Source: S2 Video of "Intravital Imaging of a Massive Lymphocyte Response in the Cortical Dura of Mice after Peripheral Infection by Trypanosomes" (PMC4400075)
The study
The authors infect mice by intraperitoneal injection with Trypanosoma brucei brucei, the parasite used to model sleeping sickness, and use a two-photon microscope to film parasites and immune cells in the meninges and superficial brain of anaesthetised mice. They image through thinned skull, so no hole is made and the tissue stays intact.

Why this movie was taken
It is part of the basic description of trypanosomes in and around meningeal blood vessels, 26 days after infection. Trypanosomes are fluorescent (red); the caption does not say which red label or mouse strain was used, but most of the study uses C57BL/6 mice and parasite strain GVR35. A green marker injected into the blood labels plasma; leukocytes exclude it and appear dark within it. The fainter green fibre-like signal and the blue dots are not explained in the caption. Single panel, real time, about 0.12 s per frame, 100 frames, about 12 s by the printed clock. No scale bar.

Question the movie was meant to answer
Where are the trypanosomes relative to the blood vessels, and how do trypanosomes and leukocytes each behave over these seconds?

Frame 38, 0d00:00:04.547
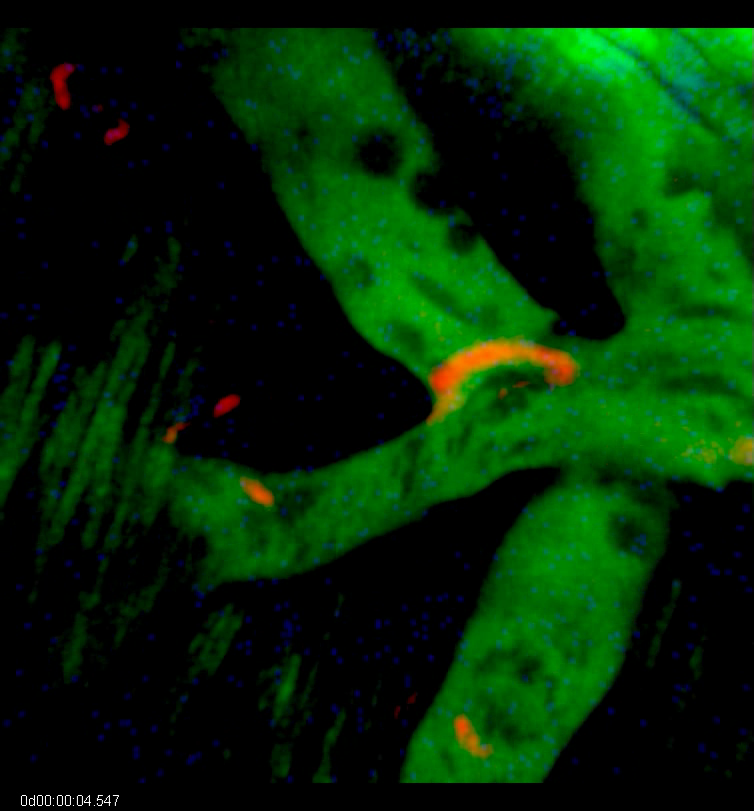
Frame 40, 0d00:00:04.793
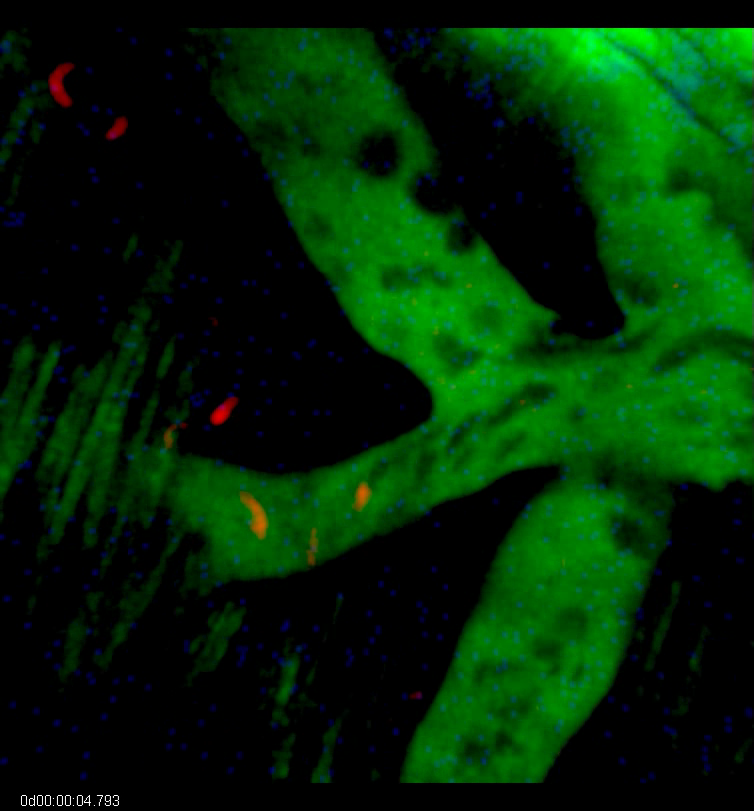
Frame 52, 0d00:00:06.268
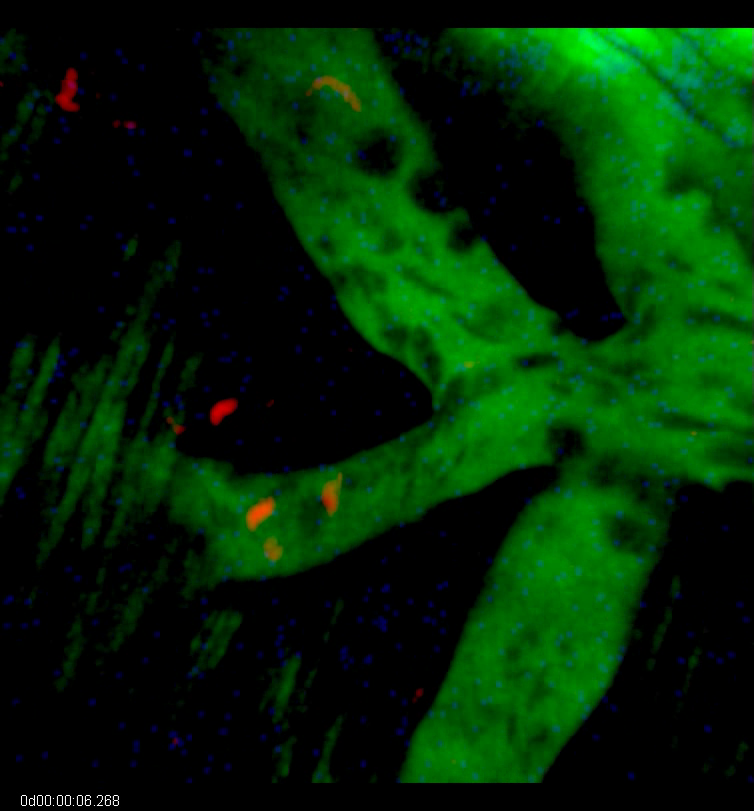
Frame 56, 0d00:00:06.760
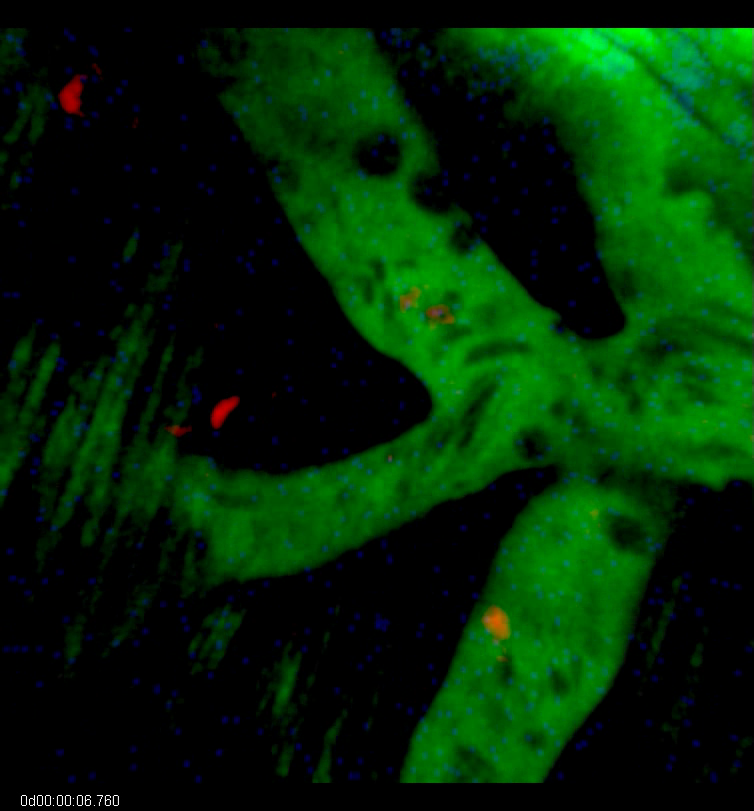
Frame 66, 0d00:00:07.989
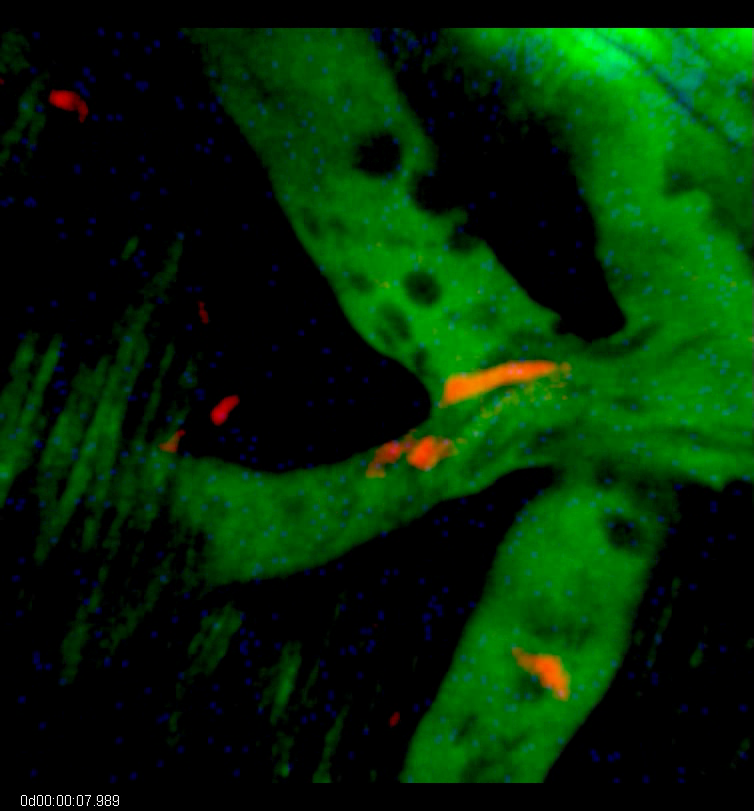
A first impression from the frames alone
The rolling leukocyte crosses the apparent mouth of the lower vessel, so that mouth may not open into the trunk in this plane. Seen: the fifth leukocyte creeps evenly along the trunk's lower border, across the front of the lower vessel. The lower vessel ends in a rounded edge behind a dim band in every sheet frame, and in the frames given no trypanosome is caught inside that band. Known: rolling needs continuous contact with endothelium. Inference: an open mouth with inflowing blood would leave no wall in this plane to roll on. The lower vessel may pass beneath the trunk, join out of plane, or be narrowed there. The roller could instead be on the roof or floor of the trunk. This weakens the notes' claim that the lower vessel feeds the junction. Its flow toward that end is supported, but the connection is not shown.

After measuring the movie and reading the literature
A rolling white cell cannot prove a wall
A white blood cell that seemed to roll across the closed end of a side vessel was slow over only one edge of that opening and then rolled along ordinary vessel wall, so it cannot show whether the two vessels join; the cells and parasites missing from that end probably leave the thin imaged slice, although a real narrow mouth is not excluded.

A leukocyte that rolls must touch a vessel wall, so the first reader argued that one rolling across the front of the lower vessel means a wall closes its mouth in this plane. The cell is real; the argument fails.

One disc is tracked in 8 of 8 frames, 50-57, moving at about 12 um/s. The gap in the trunk floor spans x 560-675. Only 3 of the 8 positions lie over it, all near its left edge; 5 lie over ordinary trunk wall. Probably the same cell came in at about 150 um/s and slowed near that edge, so it did not creep across the whole mouth; this link is inferred.

The other half of the observation holds. In 0 of 100 frames is a parasite within the band's brighter bridge; 3 frames have red at the band's upper boundary only. Blood-cell shadows occupy 0.4% there and 0.2% at the vessel's end, against 14-16% lower down. The loss is gradual, and the band is not a continuous dark wall: a stable plasma bridge has about 60% of the vessel's brightness.

What happens to the cells? Parasites move toward the junction (18 pairs against 4 away, 5 expected), a result that holds across bin choices though weakly in the narrowest. As they approach they dim and shrink, and the left wall blurs from 6-8 to 19-23 px. They do not pile up. So they probably leave the imaged slice. But the vessel narrows only from 151 to 139 px, much less than a plane grazing the roof of a round vessel would predict. I therefore give this reading 0.5. The vessels crossing without joining (0.2), a narrow plasma-passing mouth (0.17) and a stagnant or plugged end (0.1) stay open. No z-stack exists, so connection and depth are untested. In S7, an apparent gap at another junction closes between displayed frames, a caution, not proof.

The reader's caution that the connection is not shown is fair; the roller is not evidence for it. Fig 10A shows this field without discussing the junction, and the text uses S2 for fast parasites and arrested leukocytes. Fig 9 reports slow cells in other vessels; Figs 3, 4 and the S3-S5 supplements do not bear on it. The nearest outside work opened is margination at expansions in vitro (PMC2740820). This is one junction in one mouse and mainly a caveat about optical sections; interest is low.

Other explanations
1. Lower vessel passes beneath or above the trunk without joining (0.2). For: rounded dim end; 0 cells seen crossing; also explains defocus. Against: bridge brighter than the edge blur of clean walls, though stacked out-of-focus plasma could give it.
2. Narrow opening in the plane, about 5 um, passing mainly plasma (0.17). For: stable bridge in 100 of 100 frames; vessel keeps its width and brightness; cell-poor patch in the trunk above (7.9% v 16-22%). Against: parasites flow toward it but 0 enter in 12 s, and they dim before reaching it.
3. Near-stagnant plasma pocket, or a mouth plugged by arrested leukocytes (0.1). For: fixed dark bodies at (605,478) and (628,533); bright, cell-free plasma. Against: no pile-up of parasites.
4. Wall across the mouth that the cell rolled on, as the first reader inferred (0.03). For: 3 of 8 slow positions overlap the mouth's left edge. Against: the other 5 are over ordinary wall; tethers, the lip, roof or floor suffice.
5. Drift or repeated frames: excluded.

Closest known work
Nearest: PMC4400075 (source; passages and figures opened): arrested leukocytes in this movie and rolling cells in other dural vessels. What is left as new is only this one junction's description.
PMC2740820 (opened, passages): white cells marginate best just downstream of sudden expansions; in vitro, not a venous side mouth.
PMC5595162 (opened, passages): meninges imaging protocol; nothing on this junction in the passages returned.
PMC10944460 (opened, passages): infected red cells accumulate at T-shaped venous confluences in experimental malaria; other pathogen, scale and method.
PMC4735796, PMC5355999 (listing only, not opened): uneven red-cell distribution at bifurcations.

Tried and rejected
Against or empty results: vessel width barely narrows toward the end (151 to 139 px), against a strong tilt. Two narrowest flow bins weak (3 v 1, 4 v 1). Green velocimetry gave inconsistent low peaks, including some away from the junction. No change in bridge brightness as the roller passed. Right-wall edge width and the two positions nearest the end were unusable because of the arrested leukocyte and the trunk. S7 and S14: no comparable roller in frames viewed. Literature searches found no matching report.

